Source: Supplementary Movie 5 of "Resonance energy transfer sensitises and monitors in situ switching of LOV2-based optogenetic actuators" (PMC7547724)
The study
The authors work with light-controlled proteins built on LOV2, a blue-light-sensing domain. They ask whether the fluorescent protein fused to LOV2, and its distance from LOV2, affects how the tool responds to light.

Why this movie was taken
It is one of six example movies, one per construct. Cultured rat hippocampal neurons (from newborn pups) were infected with AAV carrying Ypet-spacer-optoNES under a neuronal promoter. The protein consists of the yellow fluorescent protein Ypet, a 24-residue spacer containing three nuclear localisation signals, and LOV2 joined to a nuclear export signal (NES) peptide whose exposure is meant to depend on light. The cells receive blue light at one fixed dose. Single greyscale panel; brightness should report where the Ypet-tagged protein is. Imaged with a 40x air objective by widefield fluorescence. No clock or scale bar is visible in the frames supplied; the frame interval is not stated for this movie, and the nominal pixel size at 40x is 0.30 µm if the movie was not rescaled.

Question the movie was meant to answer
Does the distribution of the tagged protein within the neurons change during blue-light exposure, and if so how and how fast?

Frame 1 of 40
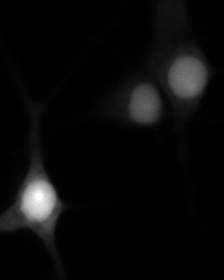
These hippocampal neurons hold the Ypet-tagged protein mostly in their nuclei, the distribution expected when import outpaces export. The three nuclear localisation signals in the spacer should recruit importins, which carry the protein in through the nuclear pores. In other LOV2 tools, the Jα helix docks against the LOV2 core in the dark and keeps an export signal built into it hidden; blue light unfolds the helix and exposes the signal to the exporter CRM1 (PMC4748110). The experiment asks whether that exposure tips the balance towards the cytoplasm here, and how fast.

All three neurons start in the import-dominated state, and to a similar degree: each nucleus is about 2.6 to 2.8 times brighter than the cytoplasm just outside it. Some protein is already cytoplasmic, since the brightest neuron's soma and several of its neurites are faintly outlined; newly made protein, incomplete import or leaky NES exposure could each explain this. That neuron probably carries more AAV copies than its two neighbours, because its nucleus is more than twice as bright although no larger. Its nucleus also contains one compact, brighter spot, probably a nucleolus, where the basic import signals may bind RNA; clusters of basic residues do this in a ribosomal protein (PMC2668802). The larger dim nucleus has a similar off-centre spot, about a tenth brighter than its surroundings, and the smaller one a fainter hint, so the enrichment is not peculiar to high expression. Whether light has already begun to act cannot be judged from one frame.

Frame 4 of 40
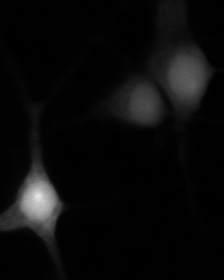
All three neurons have begun moving the Ypet-tagged protein out of their nuclei, so export is now outrunning import. Their nuclei dim step by step from the first frame onward while the surrounding somata and the bases of the neurites brighten by about a sixth to a third. Bleaching alone would dim both compartments, and a loss of focus would not fill in the somata while leaving their outlines crisp, so the protein is being redistributed. The likeliest cause is that blue light has undocked LOV2's Jα helix, letting CRM1 bind the exposed NES and carry the protein out through the nuclear pores.

The shift is still partial: the nuclei remain brighter than the cytoplasm, probably because the three import signals keep returning exported protein. The probable nucleolar spot in the brightest neuron fades along with its nucleoplasm but persists, which suggests that its bound protein exchanges with the mobile pool. The neurons start together but not at the same pace: the brightest nucleus has lost about 14% of its signal, its two neighbours about 21%. Since all three began with similar nuclear excess, the heavier load may already be stretching the export machinery in the brightest cell, although differences between individual cells could do the same.

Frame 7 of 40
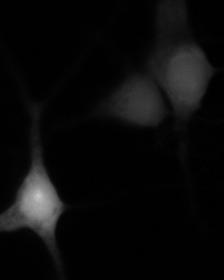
The neurons keep exporting the Ypet-tagged protein faster than they import it, and in the dimmer two the compartments are now approaching equal brightness. Nuclei dim in every successive frame while somata and neurite bases gain signal. The smaller dim neuron is furthest along, its nucleus almost merging with its soma. Its larger neighbour keeps a faint nuclear outline, and the brightest neuron keeps a clearer nuclear excess, roughly one and a half to two times its surroundings. Because widefield light also collects cytoplasm above and below the nucleus, true nuclear concentrations may be lower than they look.

The brightest neuron is again the slowest, losing about 15% of its nuclear signal over these three frames against about 20% in the others. CRM1 capacity limiting export at high expression would explain this. A larger nucleus would not, since its nucleus is about the size of the smaller dim neuron's, and it did not start with a greater nuclear excess; differences in pore number, transport factors or cell thickness remain possible. The probable nucleolus loses signal with the nucleoplasm yet still stands out, consistent with reversible binding. As protein fills the brightest neuron's cytoplasm, small darker patches emerge beside the nucleus, probably organelles that exclude it. No plateau is evident yet.

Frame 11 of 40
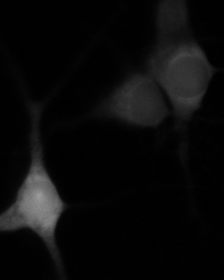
Export has now carried the Ypet-tagged protein past equal brightness in the two dimmer neurons, whose nuclei have become darker discs within brighter cytoplasm. They cross over within a frame or two of each other, near frames 9 to 11, first where the nucleus borders thick cytoplasm. Loss of nuclear retention followed by passive mixing would tend to stop near equality, so this reversal favours active export: CRM1 carrying NES-exposed protein, with nuclear RanGTP setting the direction. Cytoplasmic binding could add to it.

The larger dim neuron shows a bright rim around its nucleus. This is probably thick perinuclear cytoplasm, though export complexes lingering at the pores cannot be excluded at this resolution.

The brightest neuron lags. Its nucleus is still about 15 to 20% brighter than the cytoplasm at its neurite bases and further above its thinner flank, although a brighter cytoplasmic band is emerging at the base of its upper neurite. This fits limited export capacity at high expression; cell thickness could also blur the crossover. Its probable nucleolus keeps fading yet remains visible. The nuclei are still dimming, without a clear plateau.

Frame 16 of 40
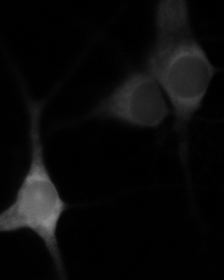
The brightest neuron is now crossing into the export-dominated state: the Ypet-tagged protein is less concentrated in its nucleus than in the cytoplasm at the neurite bases and along one flank. The reversal appears around frame 14, some three to five frames after its neighbours. High expression therefore delays the switch at most and does not block it. The delay is also one of pace: this nucleus reached half its starting signal near frame 15, its neighbours near frames 10 to 11. A heavily loaded CRM1 pathway would cause that. A higher starting ratio is unlikely, because all three began with a similar nuclear excess; a thicker cell could blur the crossover. On the opposite, thinner flank the nucleus still outshines the cytoplasm, probably because the soma's thickness varies around it.

The dimmer neurons' nuclei darken further, but more gradually, as import and export probably approach a new balance. Their cytoplasm beside the nucleus gains only about 6 to 8%, while the larger one's thick process gains about 15%, so exported protein is probably still spreading into the neurites; some Ypet also bleaches. The brightest neuron's probable nucleolus is now only a faint spot, supporting reversible binding that empties with the nucleoplasm.

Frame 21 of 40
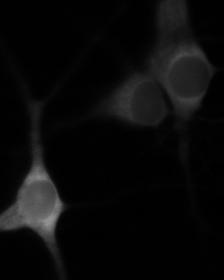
The brightest neuron is still exporting Ypet-tagged protein faster than it imports it, while its two neighbours are nearing a steady balance. Its nucleus loses about another fifth of its signal and is now darker than the cytoplasm around most of its edge; on the thin flank that was still bright before, it has come down to about level. The cytoplasm at the neurite bases gains a further 5 to 8% even though some Ypet is bleaching, so protein is still arriving from the nucleus. The probable nucleolus has almost merged with the nucleoplasm, as expected if its bound protein drains through the same mobile pool.

The dimmer neurons change less: the smaller one's nucleus darkens by about 8% and the larger one's by about 13%. Cytoplasm beside their nuclei hardly gains, but the larger neuron's thick process still fills slowly. Probably, the import signals now return protein nearly as fast as CRM1 removes it, and cytoplasm above and below the nucleus adds to the residual signal.

The brightest neuron's lower fractional loss early on and its continued loss now fit slower export under heavy load. A higher starting ratio would delay the crossover but would not by itself slow the fractional loss.

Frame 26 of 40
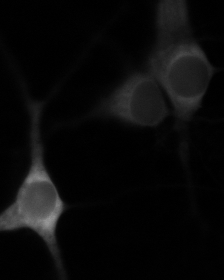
The brightest neuron is still moving Ypet-tagged protein out of its nucleus, but more slowly than before, so import and export are probably nearing balance there too. The nucleus loses about a seventh of its signal over these five frames while the cytoplasm at the neurite bases stays level within a few per cent. The reversal is now complete around the visible edge: even on the thin flank facing the broad neurite, the last place to change, the nucleus has become slightly darker than the cytoplasm. That side remains the least distinct, probably because cytoplasm lies above or below it. Only a faint, diffuse brightening remains where the probable nucleolus was.

The two dimmer neurons keep their nuclear exclusion with little further change; their nuclei fade by about 4 and 6%, and slow bleaching can account for part of that. A steady level under continued light need not mean that transport has stopped: the import signals probably still return protein while CRM1 removes it. The brightest neuron's slowing is what any approach to equilibrium would give, so the slowing itself does not reveal the cause of its lag. What sets it apart is that it takes more frames to cover the same fraction of the change.

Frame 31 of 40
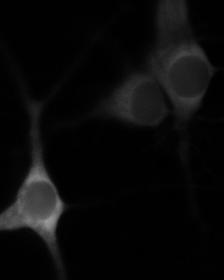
The brightest neuron makes a further small shift towards the cytoplasm, while its two neighbours hold their balance with at most a 1 to 3% fall in nuclear signal. Its nucleus darkens by roughly a tenth and the nuclear edge sharpens, including on the side facing the broad neurite. The cytoplasm at the neurite bases keeps its brightness, and the whole cell loses only a few per cent, so bleaching explains only a small part of the darkening.

The diffuse brightening left by the probable nucleolus has now all but disappeared. Any binding there was therefore largely reversible, with no obvious trapped fraction.

All three neurons now show similar nuclear exclusion, so expression level seems to have affected how quickly they switched more than where they ended up. That balance is probably set by the fraction of LOV2 the steady blue light keeps undocked, since molecules returning to the dark state would hide their NES and be reimported. The movie does not show LOV2's state directly.

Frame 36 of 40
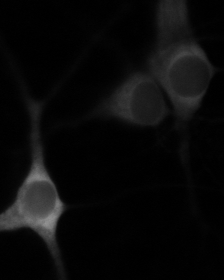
All three neurons hold the export-dominated state, with a very small further loss of the Ypet-tagged protein from the brightest neuron's nucleus. That nucleus fades by about 4% while its cytoplasm stays level and the whole cell loses only about 1%, so a little net export probably continues there. Its neighbours' nuclei fade by only 1 to 2%, which bleaching could explain.

None of the nuclei refills. Under continued blue light, CRM1 export probably still offsets import through the three nuclear localisation signals, with no sign that the response adapts or that export fails. Steady brightness cannot show whether individual molecules are still cycling; darkness or a CRM1 inhibitor would test that.

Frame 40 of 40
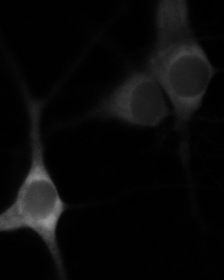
All three neurons end the movie in the export-dominated state, with no clear further redistribution of the Ypet-tagged protein. The brightest neuron's nucleus fades by only about 2%, no more than its neighbours' nuclei and close to the variation between frames, so the slow loss that continued there longest can no longer be told from bleaching.

The tagged protein therefore leaves the nuclei from the first frames, and its distribution reverses near frames 9 to 11 in the dimmer neurons and from about frame 14 in the brightest. It then settles, by about frames 20 to 22 in the dimmer pair and about frame 29 in the brightest; without a frame interval, these rates cannot be put in seconds. Bleaching does not explain the change: each cell loses only about 15 to 19% of its total signal over the movie, while its nucleus loses about 70%. The reversal and stable exclusion fit light-exposed NES driving CRM1 export, but the movie includes no unlit control or identified dark recovery, so light dependence and reversibility remain untested here.

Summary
The Ypet-tagged protein's location reflects competition between import through its three nuclear localisation signals and export through the NES. Blue light is expected to undock LOV2's Jα helix, exposing the NES to CRM1; the movie shows only the resulting distribution. In frame 1 all three neurons hold the protein mainly in their nuclei, with similar nuclear excess, so import dominates. By frame 4 the nuclei are dimming while somata and neurite bases brighten, which indicates redistribution rather than bleaching alone. By frame 7 the two dimmer neurons approach equality; they cross over near frames 9 to 11, and the brightest from about frame 14 at its neurite bases to about frame 22 on its thinnest flank. By frame 21 the dimmer pair is nearly steady, while the brightest neuron's nucleus keeps darkening, with 95% of its fall complete near frame 29 and a small tail to about frame 36. All three then keep darker nuclei within brighter cytoplasm to frame 40, with no refilling. Import and export have probably reached a new balance. The frame interval is not stated, so these times cannot be converted to seconds.

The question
Yes: the tagged protein shifts from nuclear enrichment to nuclear exclusion in all three neurons. The movie answers this part clearly; compare frames 1, 7 and 21. Nuclei lose about 70% of their signal while whole cells lose 15 to 19%, so bleaching is minor. It answers "how fast" only in frames: half of the nuclear fall is complete by about frames 6 and 7 in the dimmer neurons and 10 in the brightest. A related LOV2 export tool in HEK cells had half-times below 1 minute (PMC4748110), but this movie cannot be compared without its frame interval. The reversal past equality favours active export over passive mixing, though cytoplasmic binding could contribute. Light as the cause is a well-supported expectation, not shown here, because there is no unlit control or identified dark recovery. Nor does one construct test the effect of the fluorescent protein or spacer. In the companion movie of Ypet-optoNES without the spacer, the protein is already largely cytoplasmic in frame 1, which suggests that the signals in the spacer strengthen import. By the authors' account, such single-dose series reflect mainly initial state and maximal response rather than light sensitivity.

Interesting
The brightest neuron switches more slowly from the start: its nucleus loses about 14% by frame 4 against 21% in its neighbours, and its time constant is about 12 to 13 frames against 6 to 8. Similar starting ratios and nuclear size make those poor explanations; heavy expression loading the CRM1 pathway is more likely. In four companion movies of other constructs the brightest nucleus was likewise the last to reach half its fall. Confidence is moderate for the trend and low for the mechanism. Fitting confocal export rates across many expression levels, with and without extra CRM1, would test it.

A compact nuclear spot, probably a nucleolus, is prominent in the brightest neuron in frame 1, weakens with the nucleoplasm and is nearly gone by frame 31. The larger dim neuron has a similar, fainter spot that is nearly lost by frame 16. The basic import signals may bind nucleolar RNA reversibly. Draining is clear; the identity is moderately likely. A nucleolar marker, photobleaching recovery and a construct lacking the signals would test this.

Some nuclear signal persists through frame 40. Continued reimport, incompletely undocked LOV2 or out-of-focus cytoplasm could explain it. Persistence is clear, the cause uncertain. Confocal sectioning, varied light dose, CRM1 inhibition by leptomycin B and photobleaching under steady light would separate these.

